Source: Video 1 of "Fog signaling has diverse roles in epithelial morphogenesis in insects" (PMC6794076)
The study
The authors knock down components of the Fog pathway (the secreted ligand fog, the receptor mist and the G protein subunit cta) by RNAi in the beetle Tribolium castaneum, and use live and fixed embryos to test what the pathway does in early development. In Drosophila, Fog is known as a signal that promotes apical constriction of cells in folding epithelia.

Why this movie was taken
It compares early development live in an untreated embryo and in one with reduced Tc-fog. Top panel: wildtype. Bottom panel: Tc-fog RNAi (by the text, dsRNA given to the parent; the caption says only RNAi). Both carry a nuclear GFP transgene, so green marks nuclei; cell outlines are not labelled. Each panel is a maximum intensity projection of one egg hemisphere, anterior left, ventral down. The printed clock runs from 0 to 885 min. The text says nGFP embryos were imaged at room temperature. No scale bar is visible in the supplied frames; the frame interval is not stated.

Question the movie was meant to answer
How do the arrangement of nuclei and the tissue movements over time compare between the two embryos?

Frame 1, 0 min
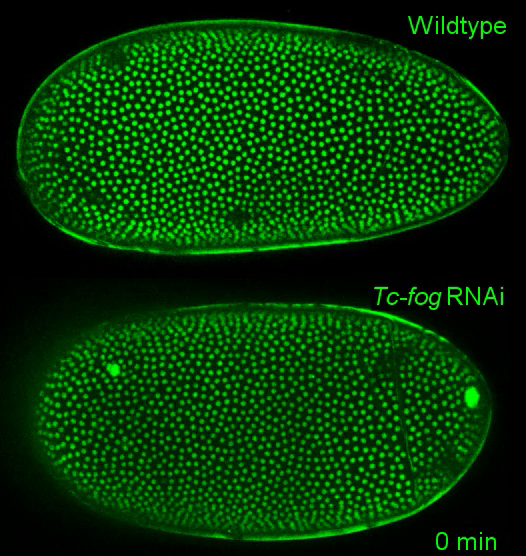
Both embryos are at the blastoderm stage: their nuclei form a single layer beneath the egg surface, and no tissue has visibly separated or folded. In *Tribolium*, nuclei divide in shared cytoplasm, move out to the surface around the yolk, and are then enclosed by membranes to make an epithelium. From other work, this sheet then splits in two. Anterior-dorsal cells become serosa, an extraembryonic cover whose nuclei enlarge and spread apart, while the remaining cells condense toward the ventral and posterior side as the germ rudiment. Mesoderm and posterior tissue then fold inward as amnion and serosa close over the embryo.

In *Drosophila*, secreted Fog acts through the receptor Mist and the G protein subunit Cta to activate Rho and myosin II, which constrict cell apices and help the sheet bend. Reducing Tc-fog asks whether beetle folding, or any earlier step, needs this signal.

For now the nuclear GFP shows small, round, apparently interphase nuclei, evenly spaced over most of the egg, with no larger, sparser serosal population. The knockdown embryo has a similar nuclear density and spacing, so most nuclei have reached the surface despite the RNAi. A patch near its dorsal posterior holds few nuclei, however, whereas wildtype shows only a smaller ventral one. The knockdown patch could be a local flaw in the forming sheet or chance damage. Cell outlines are unlabelled, so how far membranes have enclosed the nuclei cannot be judged.

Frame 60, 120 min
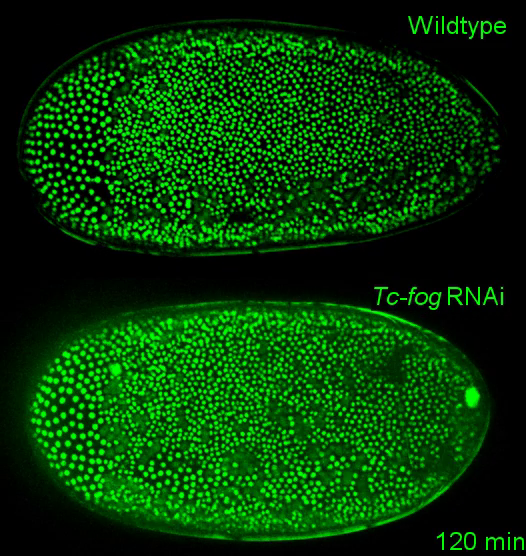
Both embryos have split into two cell populations through a round of division that the anterior cap skipped. Nuclear GFP spreads into a cytoplasmic haze when a nuclear envelope breaks down, then refills the daughter nuclei. In each embryo this haze first appeared in dorsal mid-trunk patches at about 75 min and widened by 90 min, while ventral nuclei were still intact. By 120 min, small, crowded nuclei fill most of the future germ rudiment. The anterior cap keeps larger, sparser nuclei, marking the presumptive serosa. In other *Tribolium* work, serosal cells leave the mitotic cycle and endoreplicate, which probably explains their size.

The knockdown embryo forms a similar boundary, so this early patterning and division evidently tolerate reduced Tc-fog. It still has larger nuclei, probably undivided, among hazy ventral patches, but wildtype ventral tissue is also finishing. A slight lag could be staging or egg orientation. Neither embryo shows folding, so Fog's role in bending remains untested.

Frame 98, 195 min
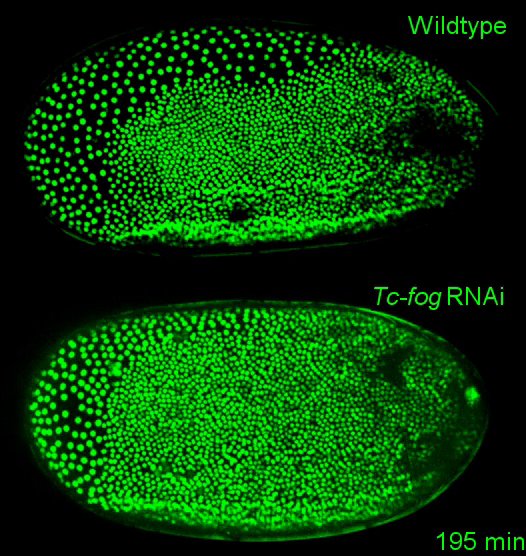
The wildtype embryo has begun condensing its germ rudiment and folding at the posterior, while the knockdown embryo has barely started. Both finished the ventral divisions by about 150 min, so the earlier lag there was small. From 165 min, wildtype serosal nuclei spread apart and extend along the dorsal side as germ nuclei pack ventrally, tilting the boundary. Serosal cells probably flatten and widen while germ cells narrow and move together. A nuclear-poor hollow opens near the posterior pole between 180 and 195 min, consistent with tissue sinking inward at the start of posterior folding. Ventral nuclei crowd together and draw away from the egg envelope, but a mesoderm furrow is not clearly resolved.

The knockdown boundary stays nearly upright, with only a narrow dorsal strip of serosal nuclei by 195 min. Its posterior nuclei become patchy without a clear pit. The nucleus-poor patch near the dorsal posterior, present since the start, was not filled by the divisions and now looks emptier, so it is more likely a lasting flaw in the sheet than the beginning of a fold. Reduced Tc-fog may therefore impair serosal spreading as well as bending, though a general delay remains possible.

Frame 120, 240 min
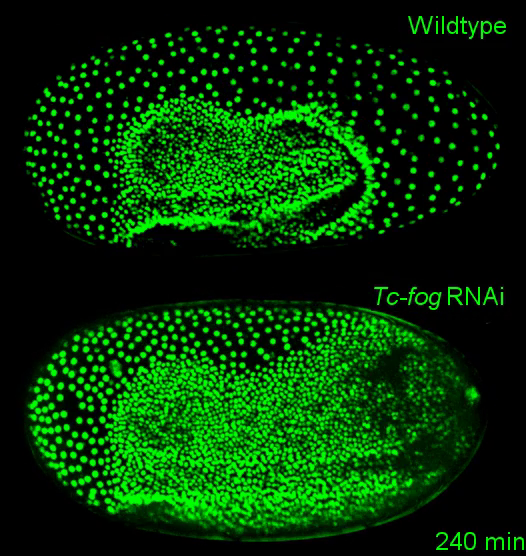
The wildtype embryo is folding its posterior germ rudiment inward while the serosa closes over it. By 210 min the shallow hollow has become a deep crescent-shaped cleft, with a lip of crowded nuclei between it and the pole. By 225 min sparse serosal nuclei cover the pole and the lip has swept anteriorly; by 240 min it has advanced more slowly, narrowing the cleft around the germ band's posterior end. The cleft is probably the forming amniotic cavity. Its inner lip becomes the layer classically called amnion, but cell tracking shows that much of that layer later moves round the edge into the embryo (PMC6047830). Serosal nuclei spread without visible mitotic haze, so their cells must flatten and widen, perhaps yielding to pull from the condensing germ rudiment.

The knockdown serosa now also extends dorsally and the boundary tilts, resembling wildtype at 195 min. Spreading is therefore slowed rather than blocked. Its posterior nuclei, however, remain at the pole without a matching pit or lip, suggesting that posterior invagination is affected beyond a simple delay, although later folding remains possible.

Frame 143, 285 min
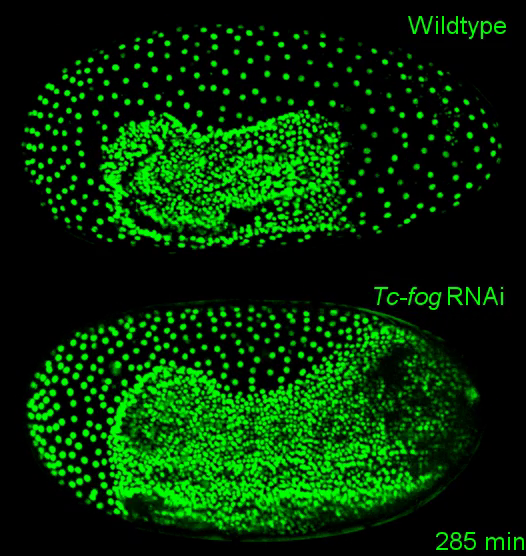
The wildtype embryo is enclosing its germ band, first at the posterior and then around the head. Between 240 and 255 min, the posterior cleft largely disappears beneath nuclei spaced more widely than germ-band nuclei but more closely than serosal ones. These probably belong to the thin cell layer drawn over the embryo as the fold advances, part amnion and part future embryo, although the projection stacks layers. A rim then curls around the head by 270 min, and the gap inside it narrows by 285 min. This gap is probably the closing serosal window, not yet clearly sealed, but a straight ventral slit beside it could be a mesoderm furrow.

In the knockdown, the mid-trunk serosal boundary sinks ventrally and nuclei crowd along the head-lobe margin around a faint hollow, so condensation and serosal spreading continue and the head may be starting to bend. Germ-type nuclei still reach the posterior pole, with no advancing lip or serosal cover. Wildtype already had a deep posterior cleft by 210 min, so this mismatch between condensation and folding strengthens the case that reduced Tc-fog impairs posterior invagination beyond a uniform delay. Whether failed apical constriction is the cause cannot be seen with labelled nuclei alone.

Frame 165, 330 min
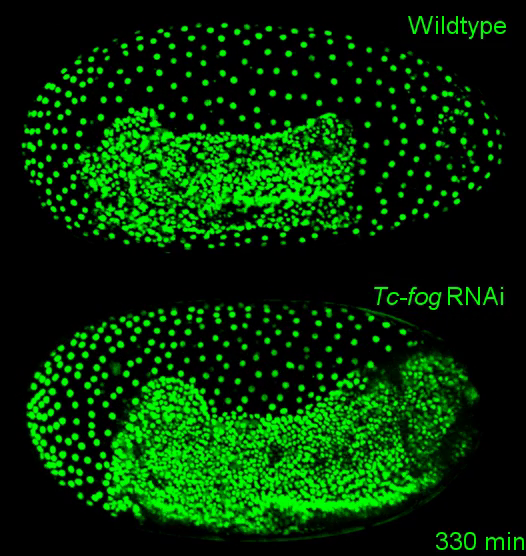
The wildtype embryo is finishing its enclosure, while the knockdown begins folding at the head. In wildtype, the ventral gap around the head narrows sharply by 300 min and is no longer visible by 315 min, so the serosal window has probably closed. The covered germ band then lengthens toward both poles, perhaps as early extension begins through cell rearrangement.

In the knockdown, serosal nuclei keep spreading toward the dorsal posterior as the trunk boundary sinks. The faint hollow inside the head margin sharpens into a dark crescent at 300 min, and a rim of crowded nuclei then sweeps across it, largely covering it by 330 min. This resembles wildtype head folding at about 270 min, so the anterior fold can form with reduced Tc-fog, at least late. At the posterior, a nuclear-poor groove now sets off a cap of crowded nuclei, but no lip advances over the germ band. The groove runs ventrally from the nucleus-poor patch seen since the blastoderm stage, so bending at a weak place in the sheet is one explanation. A late, shallow indentation or buckling under serosal spreading are others; residual Fog activity could also contribute.

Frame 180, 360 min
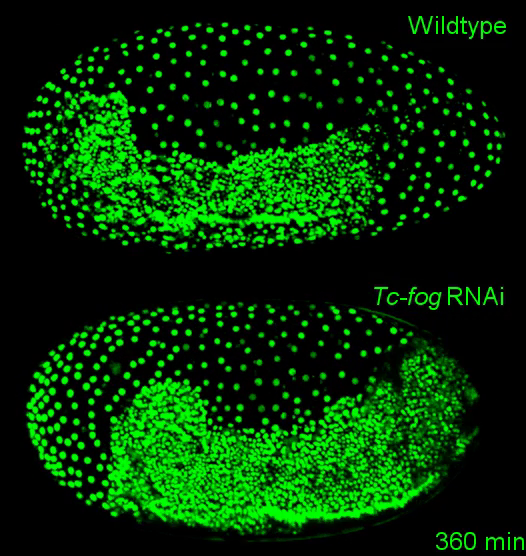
The wildtype germ band is elongating beneath its closed serosa, which supports the earlier suggestion of early extension. Its head lobes slide well forward and rise dorsally by 360 min, while the posterior end advances more modestly toward its pole. Tissue just behind the head thins, as expected if cells intercalate and trade width for length. Farther back, the dorsal edge and a dense ventral stripe of nuclei shift ventrally together, so the embryo probably also rolls within the egg. That stripe may be stacked midline tissue, perhaps mesoderm, but nuclei alone cannot identify it.

The knockdown still lags: its serosa creeps ventrally over the trunk, and crowded nuclei fill the head rim, consistent with the fold advancing. Its posterior groove becomes shallower and less distinct rather than deepening, favouring transient buckling or a stalled indentation over a late amniotic fold. Crowded germ-type nuclei remain exposed at the posterior pole, so continued condensation and serosal spreading do not substitute for posterior invagination.

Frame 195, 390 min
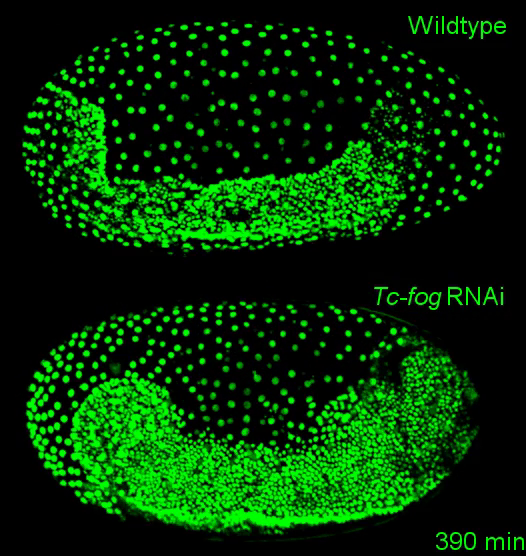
The wildtype germ band is elongating steadily under a serosa that hardly moves. Individual serosal nuclei above the trunk hold almost the same positions while the head lobes slide forward at a similar pace in both 15-min steps, so embryo and serosa are mechanically uncoupled here, as expected after enclosure. The trunk narrows from its dorsal side while the posterior end advances more modestly, consistent with cells intercalating, though part of the apparent narrowing may be continued rolling. More small, scattered nuclei now appear under the serosa beyond the dorsal posterior edge, possibly amnion or deep posterior tissue.

The knockdown head now also moves anteriorly, over or under ground that showed only serosal nuclei at 360 min, as the trunk boundary keeps sinking. Extension has probably begun, late, so it does not require completed posterior enclosure. The posterior cap of crowded nuclei stays at the pole with no amniotic lip, and with this end stationary, lengthening shows mainly at the head.

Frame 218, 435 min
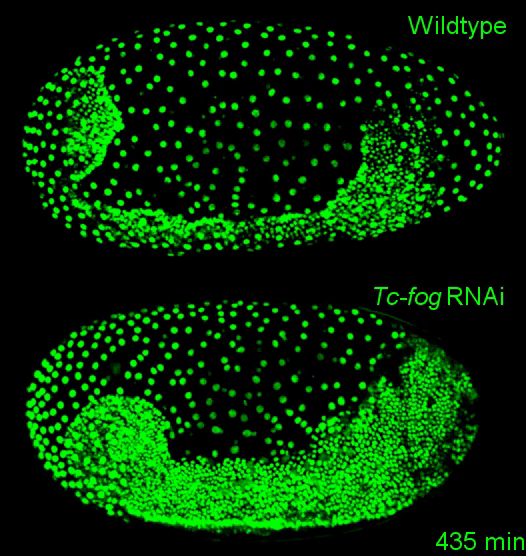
The wildtype germ band is stretching around both ends of the egg. Its head lobes rise dorsally and bulge back along the side, the tissue behind them thins to a narrow neck, and posterior nuclei fill in farther dorsally. The trunk narrows in every 15-min step, and its dense ventral stripe fades by 420 min, so rolling probably adds to the narrowing. Rolling alone, however, would not send head and trunk in opposite directions. Intercalation, which drives extension in other *Tribolium* work (PMC6047830), therefore remains the likely main cause. The dorsal posterior nuclei, earlier judged possibly amnion, now probably include germ band. Large serosal nuclei stay nearly fixed, confirming uncoupling.

In the knockdown, more large serosal nuclei now overlie the front of the head, so it is probably advancing beneath the serosa. The trunk boundary sinks and flattens. The groove beside the posterior cap fades as nuclei fill it, favouring transient buckling over delayed invagination, but its dorsal end stays open as a dark notch between serosa and cap. Crowded nuclei still reach the pole without an amniotic lip.

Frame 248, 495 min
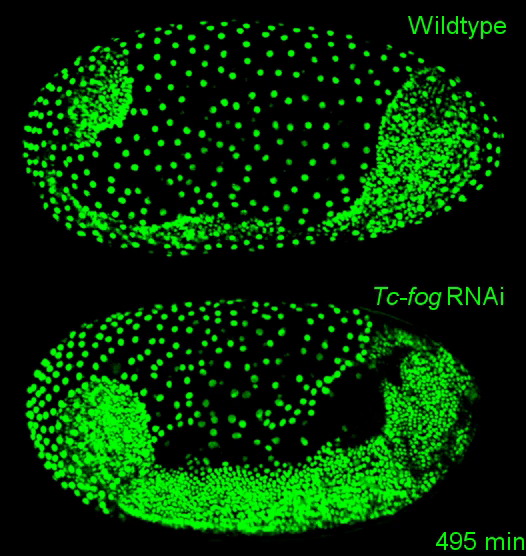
Serosa and germ tissue pull apart in the knockdown, while the wildtype germ band keeps elongating. Beside the knockdown's dorsal posterior, a nearly nucleus-free gap opens by 450-465 min and widens through 495 min, joining the dark notch left beside the posterior cap. Serosal nuclei line up along one rim and shift dorsally, while germ tissue withdraws ventrally and posteriorly. This suggests that the tissue between them stretched extremely or tore under opposing pulls from serosa and extending germ band. In Tc-cta knockdown embryos of the same study, labelled actin forms a bright line along this border, larger cells stretch between it and the germ tissue, and holes later open beside it. Whether yolk is exposed here cannot be told from nuclei. With crowded nuclei still exposed at the pole, failed posterior enclosure may leave the two tissues pulling against each other.

The wildtype trunk nearly leaves view by 450 min and partly returns by 480 min under a nearly fixed serosa, so it is probably rolling, as germ bands do inside the serosa (PMC6047830). Over 450-465 min its posterior germ band also spreads abruptly toward the pole, too fast for extension alone, then climbs dorsally by 495 min as the neck thins.

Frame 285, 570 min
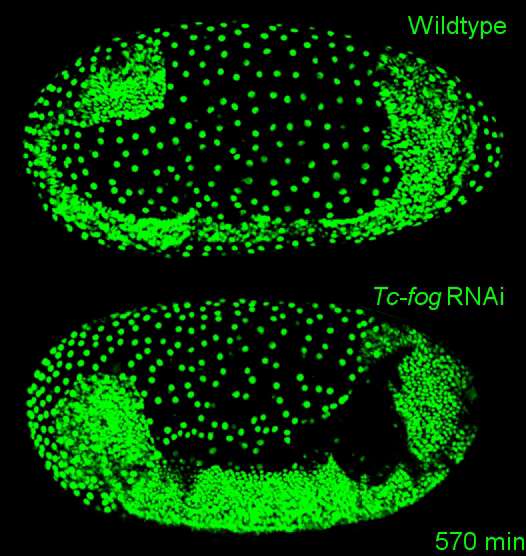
The wildtype germ band keeps wrapping around the egg, while knockdown germ tissue draws farther from its exposed serosal edge. The wildtype neck refills with nuclei and its head lobes reach farther back dorsally. Their advance is no longer steady: head and tail near each other at 540 and 570 min but part at 525 and 555 min. *Tribolium* germ band and yolk are known to pulse and rotate within the serosa (PMC6047830), and such pulses, sampled every 15 min, would give this back-and-forth on top of slow extension. A dense posterior line may be the germ band's edge or an amniotic fold.

In the knockdown, the gap now runs along the trunk and covers well over half again its area at 495 min, with serosal nuclei lined up from behind the head to the dorsal posterior. The serosal rim fluctuates and ends slightly nearer the pole, so the gap now grows mainly because germ tissue withdraws, hollowing a bay beside the cap. A few faint small nuclei lie in it, so thin amnion-like tissue may still span part of it. The head barely advances and the posterior remains uncovered, so extension probably continues poorly without enclosure.

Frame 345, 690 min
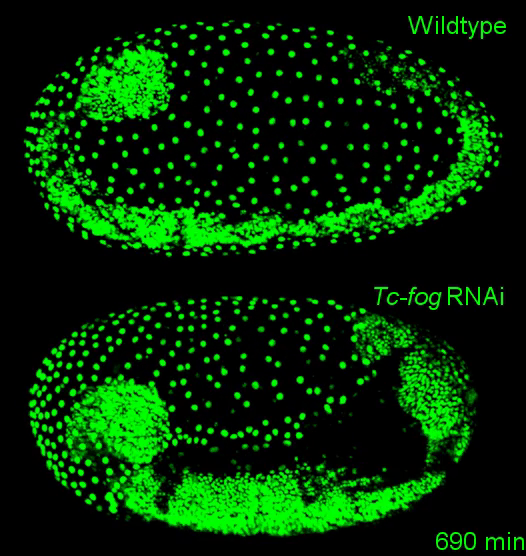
The wildtype germ band narrows around the posterior pole, while the knockdown's posterior tissues gather into separate masses around a persistent gap. In wildtype, the broad posterior sheet shrinks to a strip, with a marked step between 630 and 645 min, leaving only small, scattered nuclei along its dorsal flank. Convergent extension could cause this, but so could the embryo rolling or sinking into the yolk out of view. A mid-trunk gap opens and refills repeatedly, which favours tissue shifting in and out of view over a break. The head lobe rounds up, and the serosa stays in place.

The knockdown head also becomes rounder and more sharply set off, so this shaping proceeds despite abnormal enclosure. The gap widens until about 630 min and then holds roughly steady. The trunk flattens and develops notches, perhaps early segmental contours or buckles. The posterior cap thins toward the ventral trunk, leaving a faint, slender bridge, while a dorsal-posterior patch grows denser and more distinct beside the serosal edge. Serosal nuclei still line the trunk edge without advancing to close the gap, so delay alone looks increasingly unlikely to explain the posterior defect.

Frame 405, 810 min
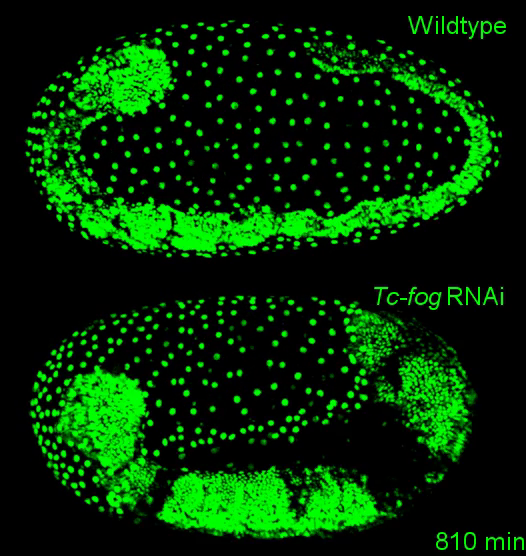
The wildtype germ band is still lengthening while swaying within the egg, whereas the knockdown embryo has split into isolated visible masses. In wildtype, the strip around the posterior pole almost vanishes by 720 min, begins to return by 735-750 min and is full again by 810 min, while a mid-trunk gap opens at 750-765 min and closes by 780 min. That reversal indicates that rolling or sinking, rather than convergence alone, explains much of the posterior narrowing seen up to 690 min. The dorsal tail still creeps anteriorly, as extension predicts, and the trunk contour becomes lobed at regular spacing, probably marking segments or appendage primordia.

In the knockdown, the faint bridge from trunk to posterior cap parts between 690 and 705 min. The tapered end of the trunk is lost between 720 and 735 min, and its visible end then withdraws anteriorly, leaving scattered nuclei. The tissue may have torn or turned out of view. Two wide clefts deepen, one behind the head and one in mid-trunk, and could be tears or buckles. Narrower divisions also begin to mark the trunk between them, as early segments would. The head slides forward late. Serosal nuclei edge posteriorly and ventrally near the dorsal patch, yet the ventral gap stays open, consistent with lasting failure of posterior enclosure.

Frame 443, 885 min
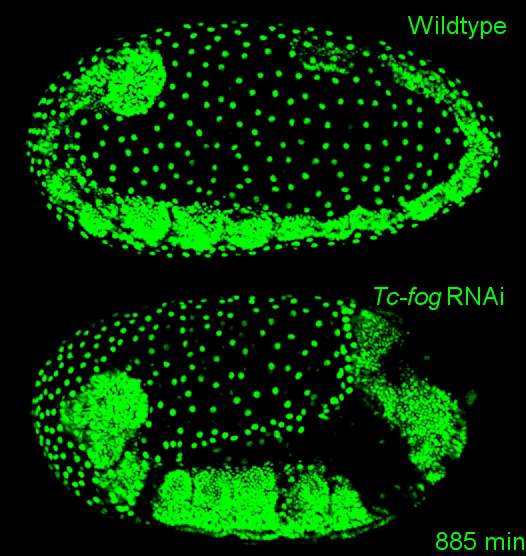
The wildtype germ band is becoming visibly segmented, and the knockdown trunk now shows comparable subdivisions despite its failed enclosure. In wildtype, clefts separate lobes of nearly equal length along the trunk and the posterior strip becomes scalloped, while the tail tip creeps anteriorly beneath a nearly fixed serosa. A gap opens behind the tail, but rolling or sinking is likelier than a break.

The knockdown trunk is divided into several blocks by narrow clefts, each block somewhat shorter than a wildtype lobe. This repeated spacing favours segments, so segmentation probably proceeds with reduced Tc-fog. The wider mid-trunk cleft is different and may be a tear or a buckle.

A band of small nuclei thickens along the serosal rim, joining the dorsal-posterior patch to the cap. The thin link along the egg's outer edge disappears between 855 and 870 min, perhaps torn or drawn from view. Serosal nuclei line up against the patch, and the posterior rim retreats slightly. The ventral gap and uncovered posterior persist to the end, which a simple delay cannot readily explain; nuclei alone cannot show whether apical constriction failed.

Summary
Both embryos begin as a mostly even blastoderm (0 min), though the knockdown has a nucleus-poor patch near its dorsal posterior. By 120 min both separate larger, sparser presumptive serosal nuclei from crowded germ-rudiment nuclei. In wildtype, serosal cells spread as germ tissue condenses ventrally. The posterior sinks inward from about 195 min, forming a deep cleft by 210 min, and serosa covers the pole by 225 min. The head fold follows, and the serosal window probably closes by 315 min. The germ band then elongates beneath the nearly fixed serosa, probably by cell intercalation, while pulsing and rolling, and shows evenly spaced segment-like lobes by 885 min.

With reduced Tc-fog, the two populations still form, but serosal spreading and condensation lag. A head fold forms at about 285–330 min, whereas no posterior lip advances and crowded nuclei stay exposed at the pole. A nearly nucleus-free gap opens between serosa and germ tissue by 450–465 min, widens until about 630 min and persists. The trunk separates from the posterior cap from about 705 min, yet divides into blocks by 885 min. In flies, Fog drives apical constriction; its loss could explain the missing posterior fold.

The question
The movie clearly shows how the arrangement of nuclei and the tissue movements differ in this pair of embryos. At 0 and 120 min they are broadly similar apart from the patch. At 240 min, wildtype has a posterior fold and serosa over the pole, while knockdown serosa remains mostly anterior-dorsal and its posterior is unfolded. At 390 min, wildtype is enclosed and elongating, whereas the knockdown has folded only at the head. The 570 and 885 min frames show the persistent gap and uncovered posterior, which simple delay does not readily explain.

It answers Fog's role only partly: each condition has one embryo, cell outlines are unlabelled, and mesoderm internalization is unresolved. Later defects may also be secondary. Tc-cta knockdown embryos of the same study also fail to cover the posterior while folding at the head, which makes a pathway effect more likely than a quirk of this egg.

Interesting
1. The knockdown's nucleus-poor patch is present at 0 min, is not filled by the divisions, and joins the later groove and gap. Fog might support the forming blastoderm before folding. Other movies of the study show holes in the blastoderm after RNAi against fog, cta and mist, some of them lasting. Confidence is moderate for a lasting flaw here but low for its cause, because wildtype also has a small bare spot and chance damage is possible. Live membrane and actin labels during cellularization in several embryos would test this.

2. The head folds while the posterior does not. Anterior folding may need less Fog or be driven by serosal spreading. I am confident of the difference here, but not of the cause. Graded or stronger knockdown, mist and cta RNAi, and local laser cuts of the serosa would separate these ideas.

3. Serosal nuclei line up along the gap, most clearly at 570 and 885 min. In normal embryos a tensed actomyosin cable forms at the serosal border and helps it close (PMC7645651), and actin also lines this border in Tc-cta knockdown embryos. The cable may therefore form without Fog signaling but be unable to pass the unfolded posterior, so the tissue beside it stretches or tears. The alignment is clear; the mechanism is a guess. Myosin imaging, edge ablation with recoil measurement, and amnion markers would test it.

